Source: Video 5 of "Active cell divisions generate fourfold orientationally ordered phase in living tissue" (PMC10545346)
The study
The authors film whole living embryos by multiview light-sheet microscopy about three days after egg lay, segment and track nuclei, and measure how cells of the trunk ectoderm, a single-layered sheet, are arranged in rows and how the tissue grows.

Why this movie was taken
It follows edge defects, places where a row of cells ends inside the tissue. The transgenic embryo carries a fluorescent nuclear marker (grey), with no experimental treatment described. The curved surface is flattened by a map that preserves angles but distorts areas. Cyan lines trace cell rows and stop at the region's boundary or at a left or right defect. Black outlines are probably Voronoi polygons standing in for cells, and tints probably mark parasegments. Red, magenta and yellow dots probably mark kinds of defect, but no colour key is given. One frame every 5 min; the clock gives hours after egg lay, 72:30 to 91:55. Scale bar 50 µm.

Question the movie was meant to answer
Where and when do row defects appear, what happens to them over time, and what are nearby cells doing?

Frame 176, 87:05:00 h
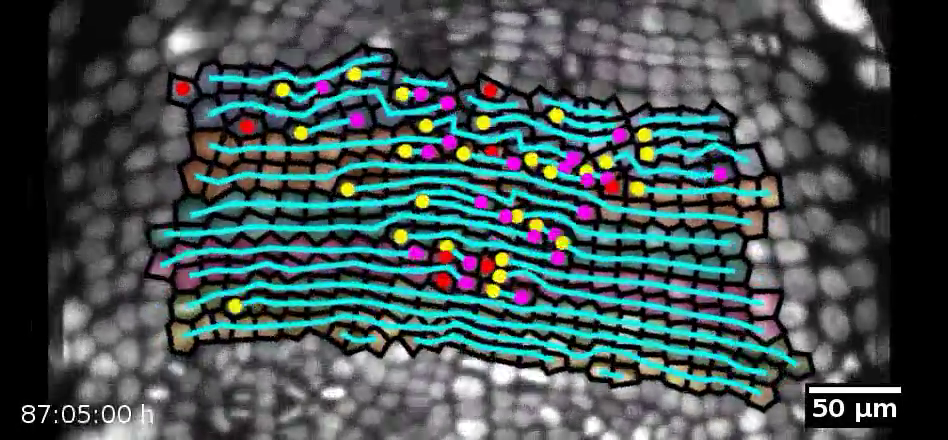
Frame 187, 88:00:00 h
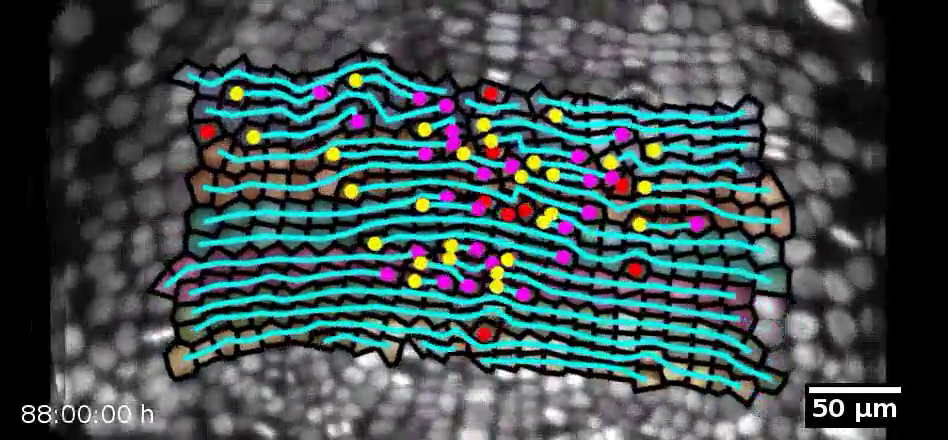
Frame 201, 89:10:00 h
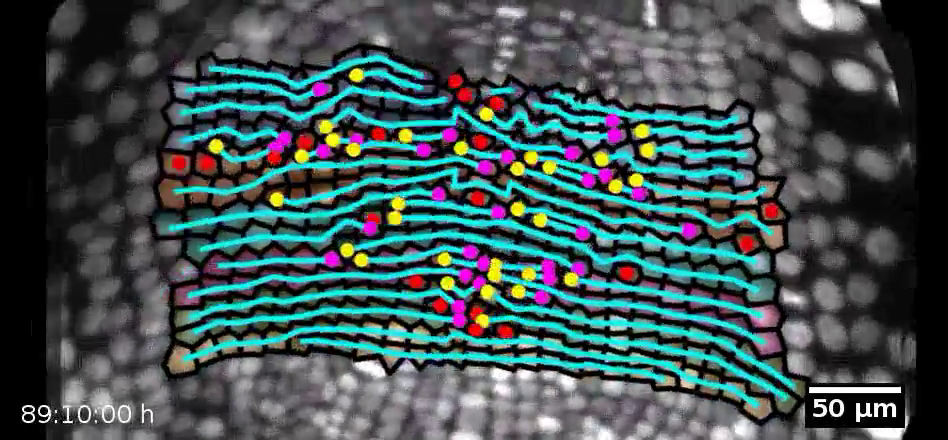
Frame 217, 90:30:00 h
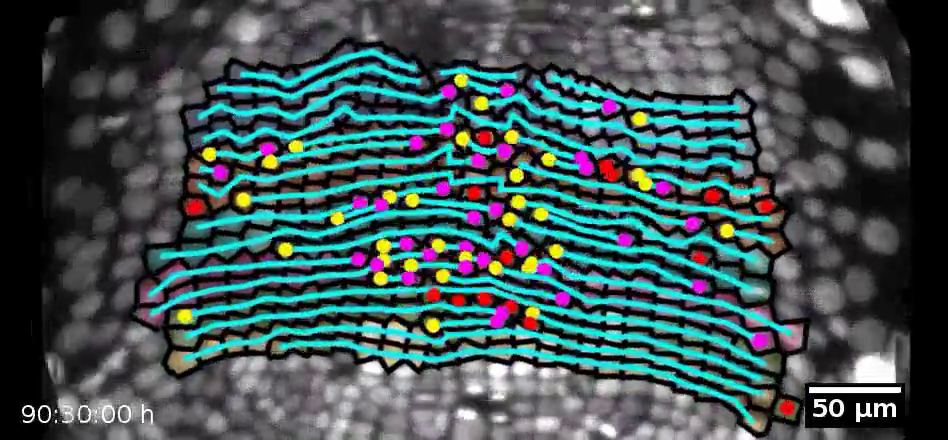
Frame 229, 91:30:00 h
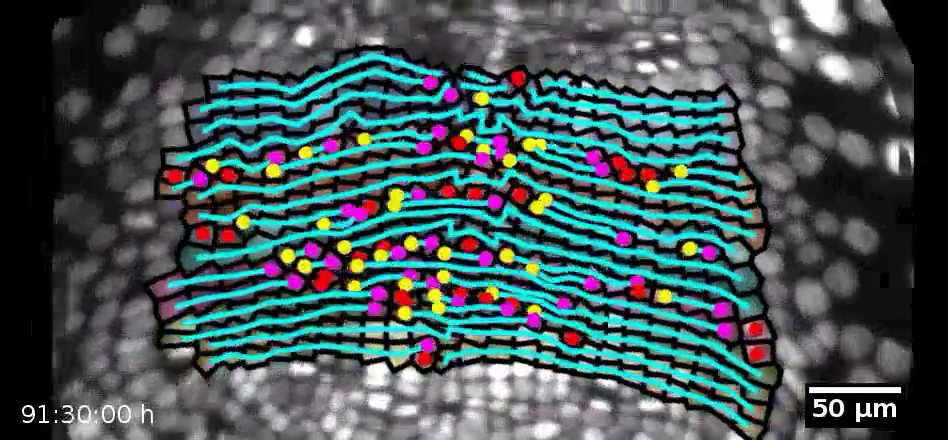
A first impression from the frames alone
A flank knot of row ends stays in one mediolateral column for about six hours. The notes conclude that flank defects are transient and only central ones last. A cluster of isolated cells and opposite row ends is nevertheless present at about the same distance from the centre in the sampled frames from 85:45 to 91:30, and is thinner at 91:55. Rows are traced on both its sides. A cluster at a similar distance on the other flank links up by about 89:25. The place may persist while its cells change, because successive daughters could renew the knot. A late-dividing column, a future limb or segment-border territory, or a register mismatch between medial and lateral rows could hold it there (inference).

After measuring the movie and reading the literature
A lasting row misalignment on one flank
In one flank of a single crustacean embryo, a small cluster of broken cell rows stayed in place for about six hours; part of it is neighbouring rows that meet out of step rather than rows that truly end, and the rest goes with ordinary irregular timing of cell divisions.

Could not be tested: other embryos, cell lineages, and the authors' rule for linking cells into rows. One test went against a special column.

In the Parhyale trunk, cells lie in rows. Two waves of division turn each one-row band into two and then four rows, and the paper says that most row ends are carried outward. The first reader saw a group of row ends that stayed on one flank.

The group is real, in one flank of one embryo. Two neighbouring 30-px columns about 55-85 µm from the midline hold a mark in 99-100% of 76 frames, against 17-46% farther out and 88%, with about half as many marks, in the mirror columns. Seven of 62 mark tracks last three hours or more; none of 98 do on the rest of that flank. Most marks flicker (median 2.5 frames).

SI Video 3 is the same embryo, mirrored and without overlay, so the nuclei under the marks can be seen. The knot has two parts.

In the upper part, three of four row-end cells tracked well and stayed under their marks undivided; the fourth is undecided. Rows on the two sides are nearly equal in number but out of step. One medial end stays level (0-6 degrees) with one lateral start but is finally linked to another at 35-42 degrees, and no angle changes when the two pairs of marks vanish. These marks did not go by movement. A zigzag at a similar place hours before may be the origin; this is inferred.

In the lower part, at the second band, division is irregular: one of three steps in one row takes about 3.3 h, and one of four cells in the next row divides after cells farther out. But the other flank also shows a pause of about 2.5-3 h and a cell that is skipped, with no equally dense knot. Late division therefore does not mark out this column. Such variation in order is already published for two tracked limbs (PMC5929908), and division points scatter round the fitted waves in Fig. 3 and Fig. S11.

So the observation holds with a smaller distance and an earlier start. Of the reader's explanations, register mismatch is supported for the upper part as a description; renewal by daughters is wrong there; a special late column is not supported; a limb territory is untested. The paper prints this cluster in Fig. 2h and says that some defects remain; all five main figures and Fig. S11 were viewed and none maps defect lifetime. What is left as new is small: some marked row ends are lasting offsets, not moving defects.

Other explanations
1. Row-tracing artefact alone (20%). For: angles unchanged when 2 pairs of marks vanish; flicker at 222-223; median track 2.5 frames. Against: the offset is visible in raw nuclei; long tracks 7 of 62 here, 0 of 98 elsewhere on that flank.
2. Place held while all its cells are renewed (5%). Against: 3 of 3 well-tracked row-end cells of the upper part persist undivided for about 3.5-5 h. It can apply only to the lower chain.
3. Ordinary wave front plus normal variation in division order (about 45% for the lower part alone). For: pauses and skipped cells on both flanks; published variability. Against for the whole knot: the upper set and the medial ends near x 575-590 do not move out.
4. Late-dividing column special to this site (10%). For: 1 of 3 long step, 1 of 4 out of order. Against: the same on the other flank.
5. Limb or segment territory (<10%, untested). No marker; weaker counterpart on the other flank.
6. Drift, splice or focus (<3%). Registration r>=0.92 at every tenth frame from 100 to 230.

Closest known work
PMC10545346 (source, passages and figures opened): same embryo, same marks, the cluster itself in Fig. 2h; residual defects stated. Left over: the measured persistence of one flank site, and that 2 pairs of its marks are rows out of step whose marks vanish with no change of angle.

PMC5929908 (Wolff et al. 2018, opened): the nearest paper for the division order. In two tracked T2 limbs the second wave runs medial to lateral, cd rows slightly ahead of ab, and the order varies between limbs (cd8/9 before cd7 in one limb; cd6/7 before cd5 in the other). My late and skipped cells are the same kind of event, so that part is already known. It has no row-defect analysis in the passages read.

Other hits seen only as titles and openings.

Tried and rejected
A wave pause as the special cause of the knot: dropped after the other flank showed similar pauses and skipped cells. Matching SI Video 3 unflipped failed (r<=0.38); a broad flip search returned nothing; mirrored it matched. Automatic mitosis count by column not used: bright interphase nuclei contaminate it. Brightness kymograph mixes two rows. Automatic track of the band-2 cell at x 645 drifted; timings were read by eye instead. Net row count was near zero but ranged -2 to +2. SI Videos 4, 6, 7 carry no defect marks.

